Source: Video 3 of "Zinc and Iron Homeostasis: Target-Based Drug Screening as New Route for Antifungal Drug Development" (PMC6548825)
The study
The authors build fluorescent reporter strains of the fungal pathogen Candida albicans, in which promoters of metal-regulated genes drive GFP or dTomato, for use in drug screening. The zinc reporter uses the ZRT2 promoter and the iron reporter the HAP43 promoter, integrated into the genome of strain CaI4.

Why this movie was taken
It is the untreated condition for the iron reporter (Hap43prom-dTomato); companion movies show reporter strains with 5 µM of the metal chelator TPEN. Cells grow in RPMI, pH 5.6 (the medium used for yeast-form growth), at room temperature in a clear-bottom 96-well plate. The view is a single panel with transmitted light in grey and dTomato in red; red is designed to report activity of the iron-regulated promoter. Images were taken with a JuLI Stage recorder at 20-fold magnification, every hour for 24 h. The file has 12 frames, so the interval between movie frames is uncertain; no clock or scale bar is visible.

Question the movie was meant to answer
Without any added chelator, how do growth and reporter fluorescence behave over time?

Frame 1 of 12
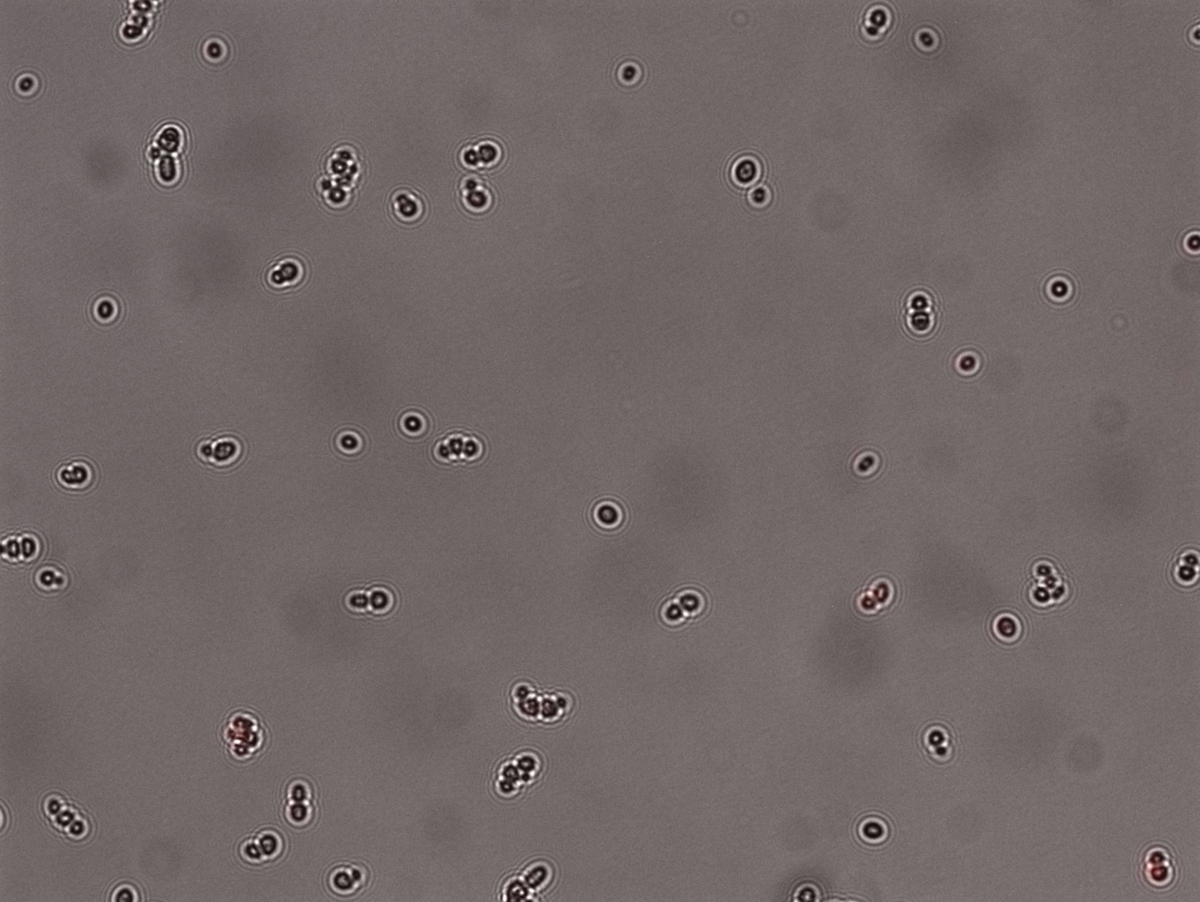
These are *Candida albicans* cells in yeast form, which multiply by budding: a mother grows a daughter from its surface, and the two may stay attached after division. Each cell must balance its iron, which it needs for haem and iron-sulphur proteins but which is toxic in excess. From other work, the GATA factor Sfu1 represses *SEF1* and iron-uptake genes when iron is plentiful; when iron runs short, Sef1 activates *HAP43*, and Hap43 then represses *SFU1* and iron-consuming pathways (PMC5717023). Here the *HAP43* promoter drives dTomato, so signal should report perceived iron shortage, though with a lag for the protein to mature and, because dTomato is probably long-lived, a memory of earlier expression. High iron also destroys Hap43 protein itself (PMC10259491), a layer this promoter reporter cannot show. With no chelator, the movie asks how far growth in RPMI, which has no iron salt in its standard recipe, engages this response by itself.

The population is sparse and in yeast-form growth: round to oval single cells lie among mother-bud pairs and small clusters. One or two groups already hold an elongated cell, but there are no filaments. Most cells show no detectable dTomato, so promoter output is low, but one compact cluster, a few pairs and a few single cells already carry weak signal. That unevenness probably reflects differing iron stores or leftover reporter from preculture; one frame cannot separate these.

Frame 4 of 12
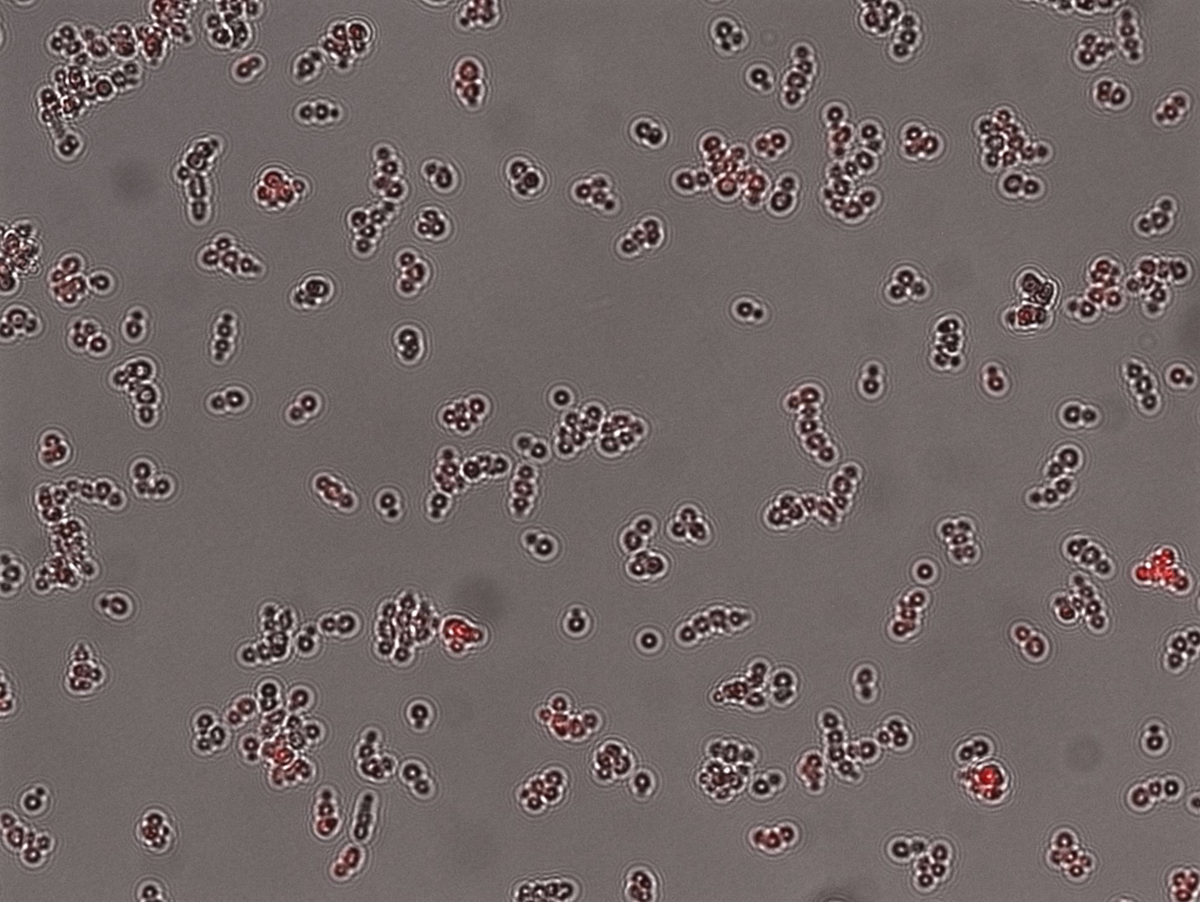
The yeast are multiplying, and many now make more reporter than they held at the start. Groups of four or more attached cells have largely replaced singles and pairs, and many carry small buds, so daughters stay with their mothers after division. Settling also added cells early: roughly 100 become about 330 in the first interval, as the blurred shadows of floating cells thin, then only double over the next two, a rise that budding can largely explain. Growth remains budding; a few cells are elongated, but there are no clear hyphae.

Weak dTomato now appears in many groups. Groups that stayed in view brightened as they budded: one small, barely labelled group became clearly labelled without any visible arrival. Division dilutes a stable protein, so this means new reporter was made from the *HAP43* promoter, although late maturation of existing protein may add a little. Two of the brightest clusters, by contrast, landed already bright, and some cells labelled at the start hardly gained. Growing cells are probably sensing less iron than in preculture, or adjusting to the move into fresh medium. Yet many equally budded groups stay dark, so proliferation alone does not set the response.

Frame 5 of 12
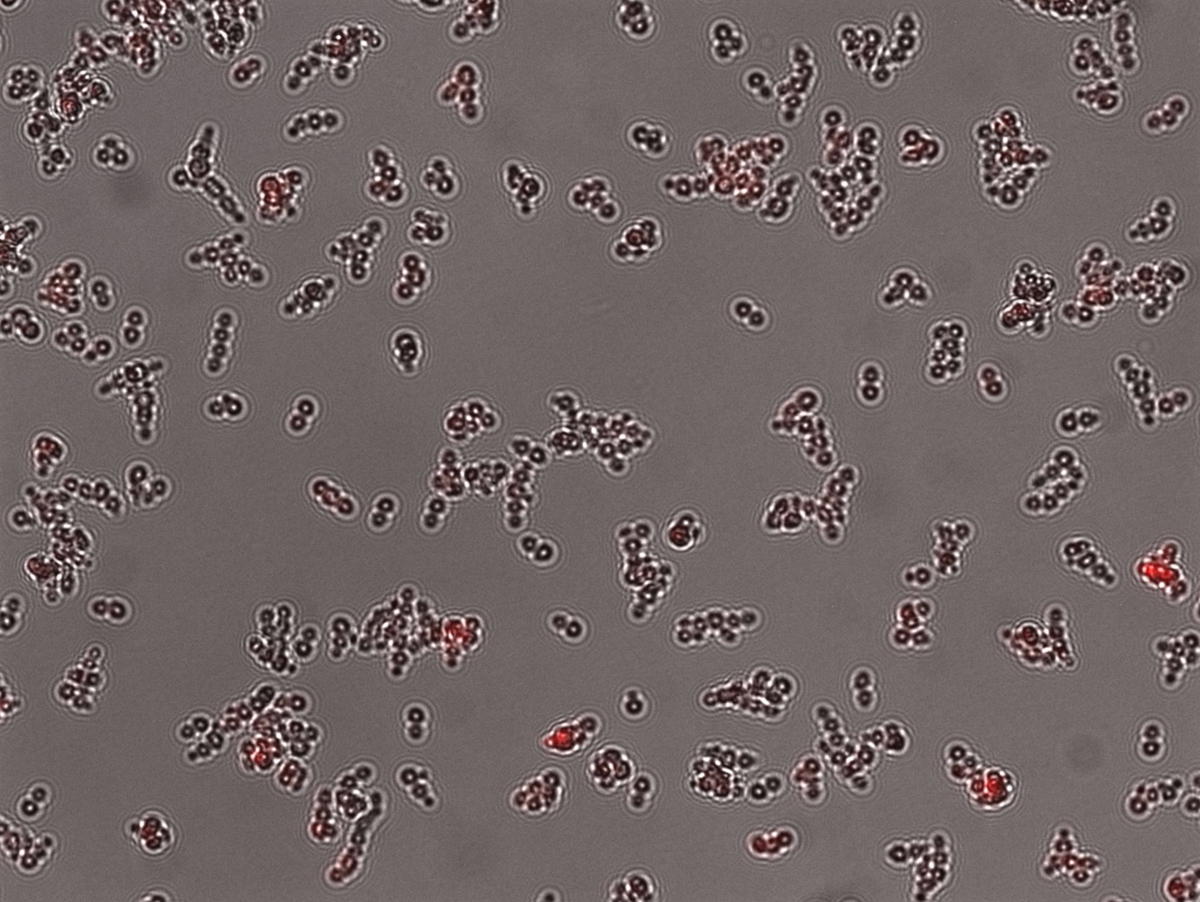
The yeast keep dividing without a culture-wide switch into iron starvation. Most groups can now be matched between frames, so this growth is mainly local budding: small buds have swollen to nearly their mothers' size, pairs have become short chains or clumps, and neighbouring groups have grown into contact. No clear hyphae have formed.

dTomato remains patchy. The brightest clusters are mostly the same ones as before, which favours a persistent, probably inherited state, though a long-lived reporter would add to that persistence. One bright cluster now abuts a larger, budding group that stays mostly dark. Since both share nearly the same medium, local iron depletion alone is unlikely to explain the difference; cell iron stores or promoter responsiveness probably matter too. That bright cluster has spread and carries dimmer cells at its edge, as expected if growth dilutes the reporter. Another cluster looks brighter but also more compact, so overlapping cells may account for part of its gain.

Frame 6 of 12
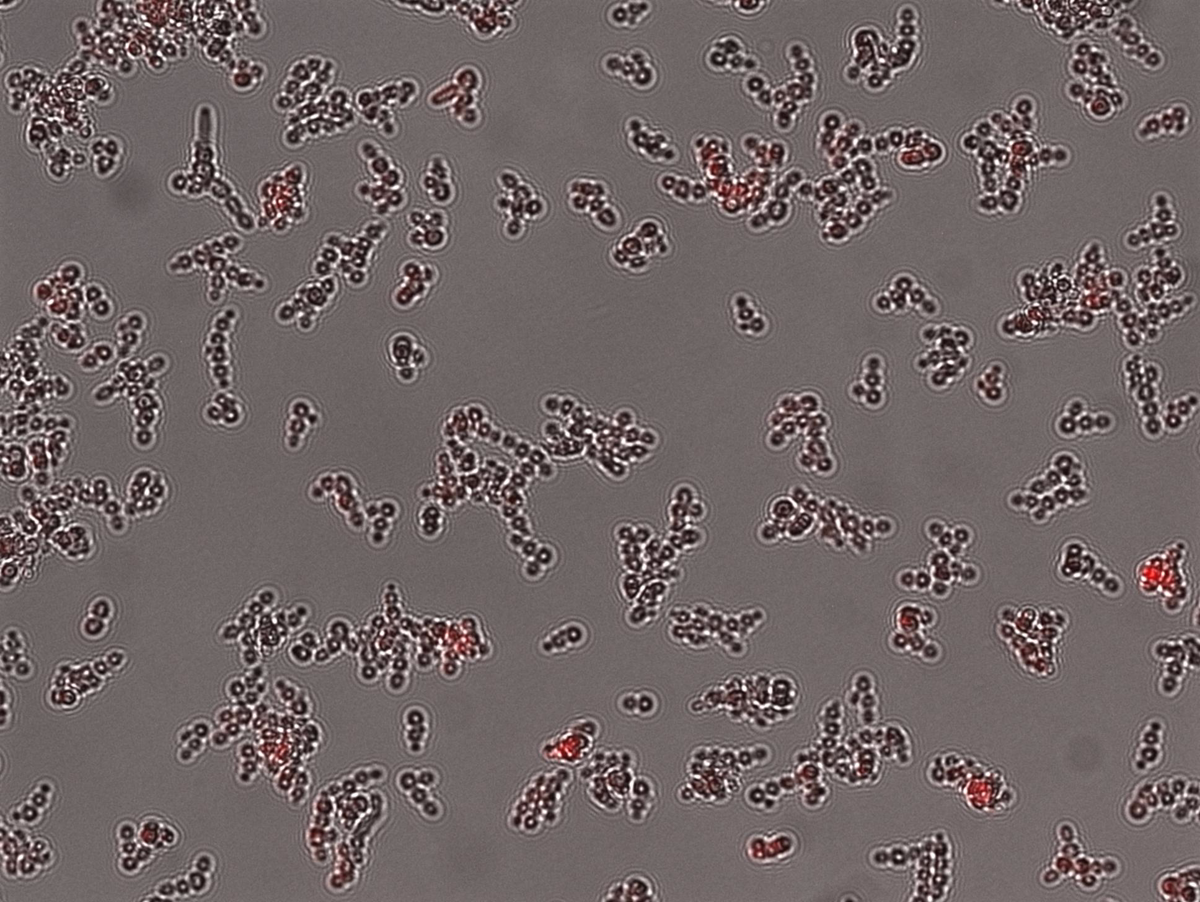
The yeast keep budding, and on average growth now outruns reporter synthesis. Several isolated pairs have three or four cells, suggesting up to about one round of division, while a few remain pairs, so cells are not cycling in step. Larger groups extend branches of budded cells and merge with neighbours; some of the crowding at the left edge probably comes from groups shifting into view.

The field as a whole holds slightly more dTomato than before, but it is spread over more cells, so the average cell is a little dimmer. In the bright group that abutted a darker one, the total barely changes while its brightest cells fade, which supports dilution as stable reporter is shared with daughters. An exception is the arc-shaped group in the upper field, whose brightest cells gain signal; continued synthesis or cells stacking up could explain this. Most dark groups stay dark despite new buds, so one more round of growth has not pushed the population into a shared iron-starvation response.

One dark branched group now bears a long, narrow projection, grown from what was a short outgrowth, and its other arm is a chain of elongated cells. A small labelled group has an elongated cell too. These could be early filamentous growth, but are too rare to suggest a population-wide switch.

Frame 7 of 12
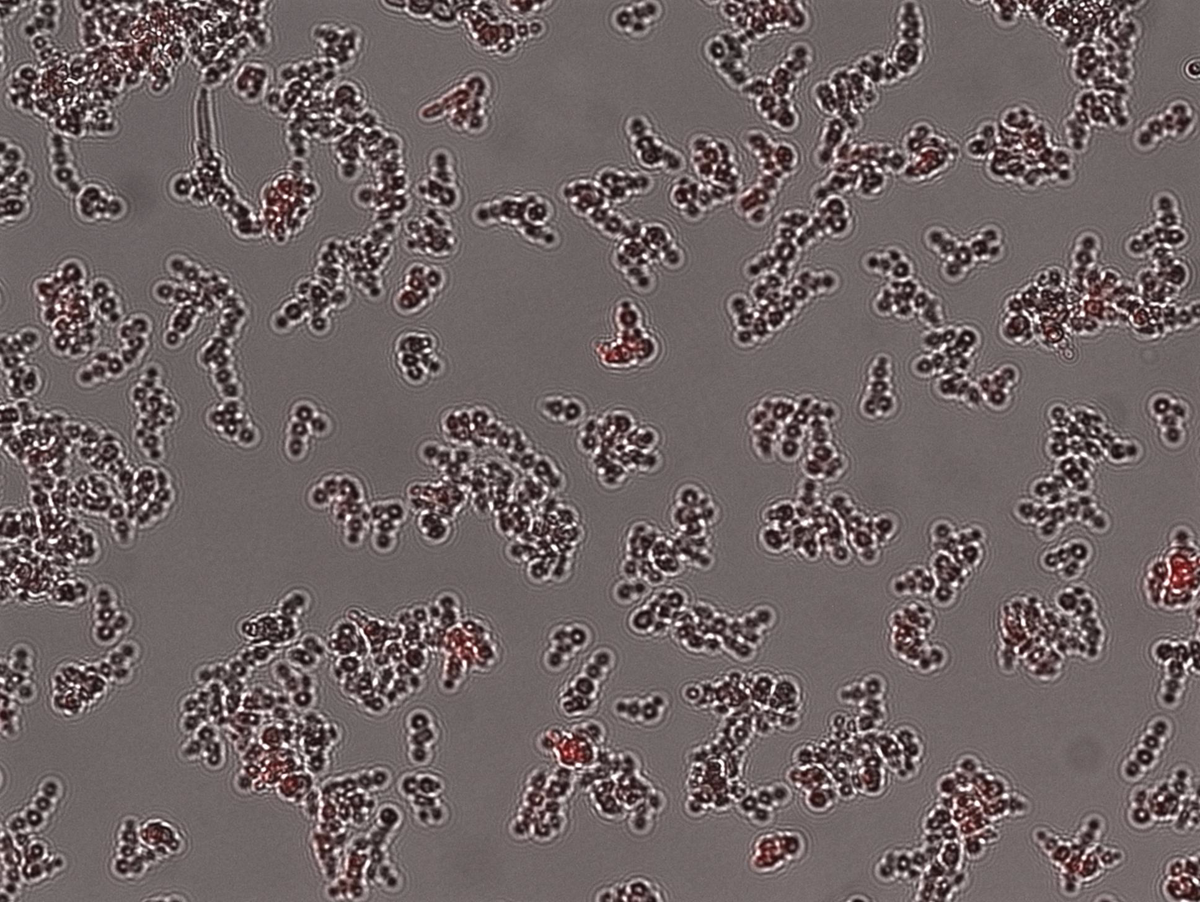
The yeast keep budding while the dTomato they hold is spread more thinly, so iron shortage is still not driving a population-wide response. Some isolated pairs have become groups of about four and larger groups have branched into their neighbours, but a few small groups have added barely a cell, so growth remains uneven. Most bright clusters are larger and dimmer, while the total label in several has fallen only slightly. This fits reporter being shared with daughters faster than the *HAP43* promoter replaces it. However, cell outlines have also thickened, so a shift in focus probably exaggerates the drop in the brightest spots.

Clumps can also break and move. The arc-shaped group has lost its brightest part, while a bright group now lies in formerly empty space nearby. The signal lost from one nearly equals the signal found in the other, so this is most likely a detached fragment; its sudden appearance is not promoter induction.

The narrow projection is now longer by a little over a cell diameter and its tip reaches the clump beside it, supporting real polarised growth. It carries little dTomato. A second, clearly labelled elongated cell has also lengthened in a small group nearby, so elongation occurs in both dark and labelled cells. Budding still dominates elsewhere.

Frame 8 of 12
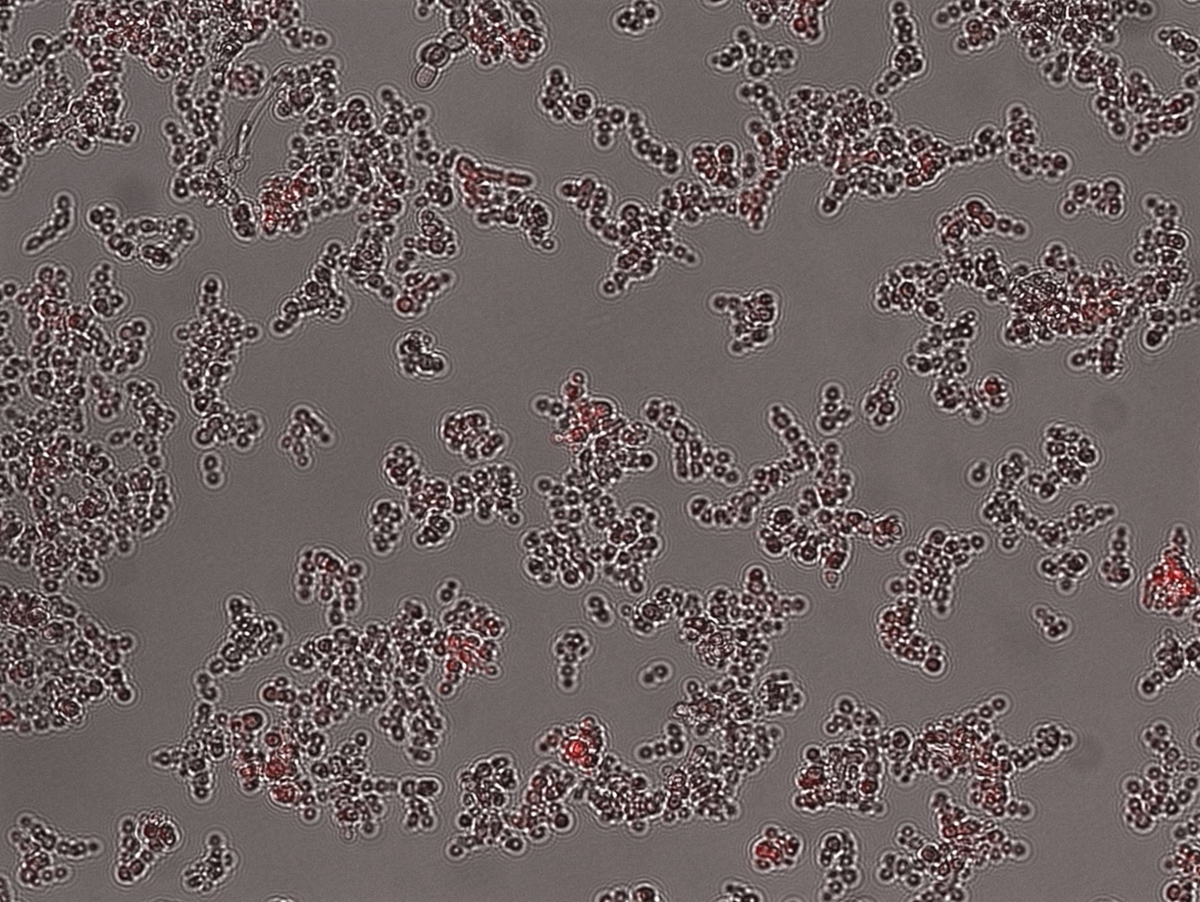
The yeast keep multiplying by budding, and their clumps are now loose enough to spread, shift and join. At the left edge, compact heaps have opened into broad sheets, exposing many cells that had overlapped, so not all the added area is new growth. Several central groups have moved or recombined while nearby ones stayed put. This suggests weakly anchored clumps that growth or fluid movement can displace, rather than a firmly attached biofilm. Growth remains uneven: a few small isolated groups have added few or no cells.

Most cells, even in crowded sheets, still show little dTomato, so crowding has not yet driven a shared iron-shortage response. Several strong clusters persist where they were. The bright cluster that appears in the centre is most likely the loose fragment seen before: its old place is empty, and the centre has gained about the amount of label it carried.

The narrow projection is now bent and pale, and appears somewhat longer, with a division along it that looks like a cross-wall; a change in focus makes the exact gain uncertain. A labelled elongated cell has joined a nearby branch, and a chain of large, pale, elongated cells has come further into view at the top edge. Such cells remain a small minority, so filamentous growth has not spread through the population.

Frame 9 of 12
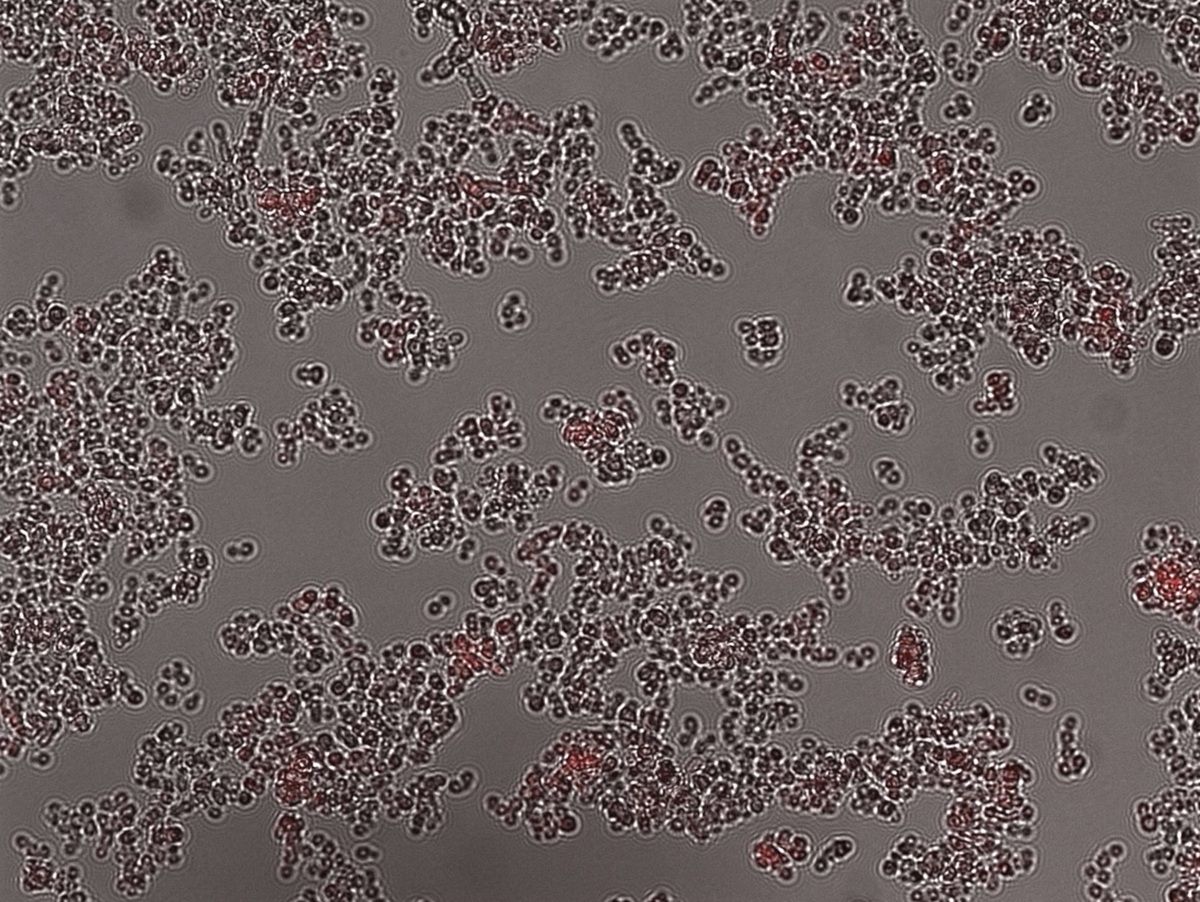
The yeast are still multiplying by budding, and their clumps are now joining into continuous sheets. Much of the open space between central and lower groups has filled, through both new cells and sideways movement of existing groups. Several pairs and small clusters also appear in formerly empty areas. They were probably shed from clumps or settled from above, since division there could not have produced them without a visible parent.

Even in this denser population, most cells show little dTomato, so total iron demand has evidently not yet switched on *HAP43* throughout the culture. Several bright clusters persist within dark sheets, and the lower-left one looks dimmer and more diffuse, again consistent with dilution. A compact bright clump at lower right lies where the weakly labelled end of a longer chain had been; that end may have broken off and piled up, so stacked cells could explain its gain without promoter induction.

A chain of elongated cells near the top suggests local pseudohyphal-like growth, but yeast cells still dominate.

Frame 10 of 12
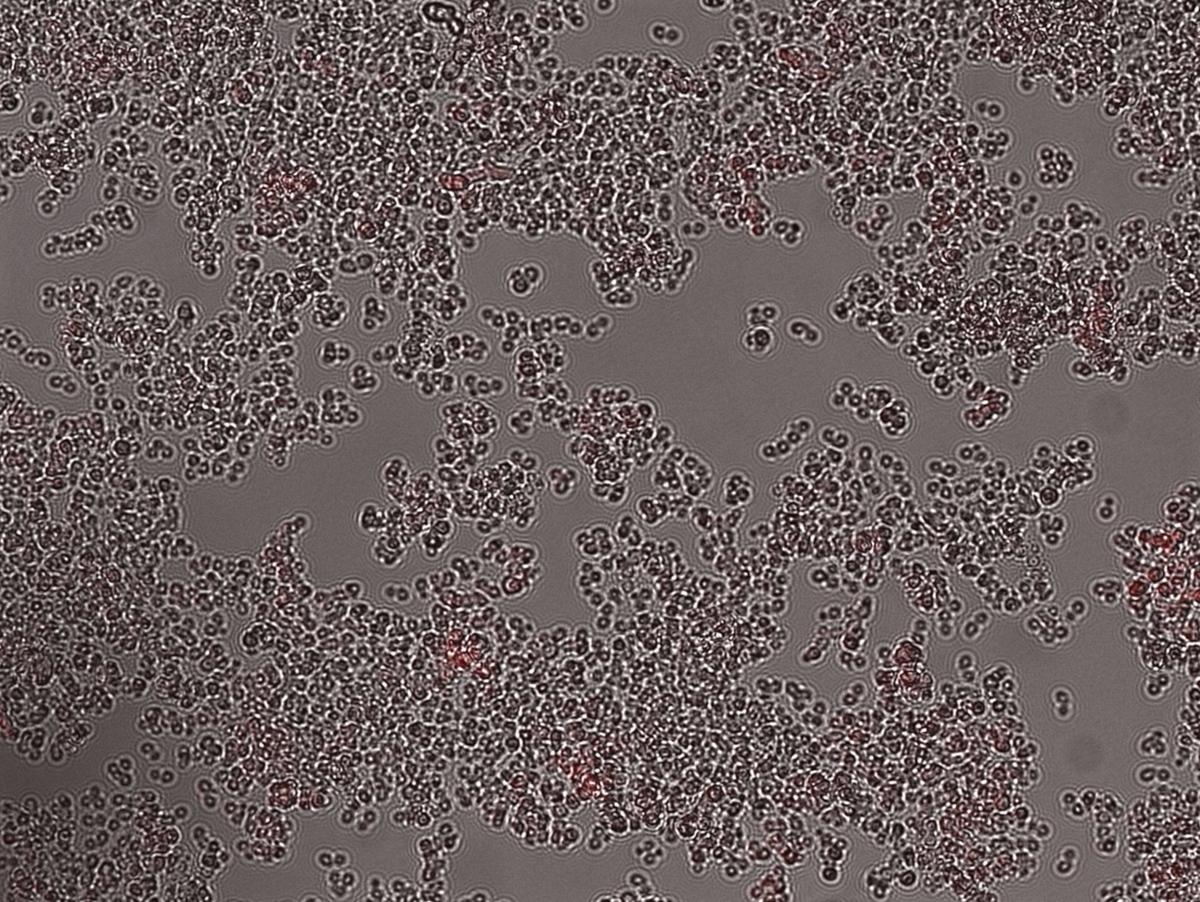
The yeast have gained ground quickly, and their separate clumps now form broad, nearly continuous sheets across the top, left and bottom of the field. New buds and daughter cells account for part of this. However, heaps have also loosened and spread, and cells may have settled from above, so covered area overstates division. An isolated group of about eight cells in the upper centre is reduced to a few cells with a pair beside it, suggesting that small groups shed cells too.

Despite the crowding, *HAP43* output has not risen across the population: most cells remain nearly dark, and the average cell is dimmer than before. Several bright clusters persist in place. The central-lower one keeps its total label, which argues against rapid loss of the reporter, while the central and lower-left ones are dimmer within larger groups, as expected from dilution and from spreading of stacked cells. The compact lower-right clump has opened and dimmed, supporting stacking as part of its earlier brightness. The right-edge cluster covers about the same labelled area, but its brightest cells have faded and its total has fallen slightly, so it shows spreading and dilution rather than continuing synthesis.

A few elongated, labelled cells persist near the top, but budding yeast still dominate.

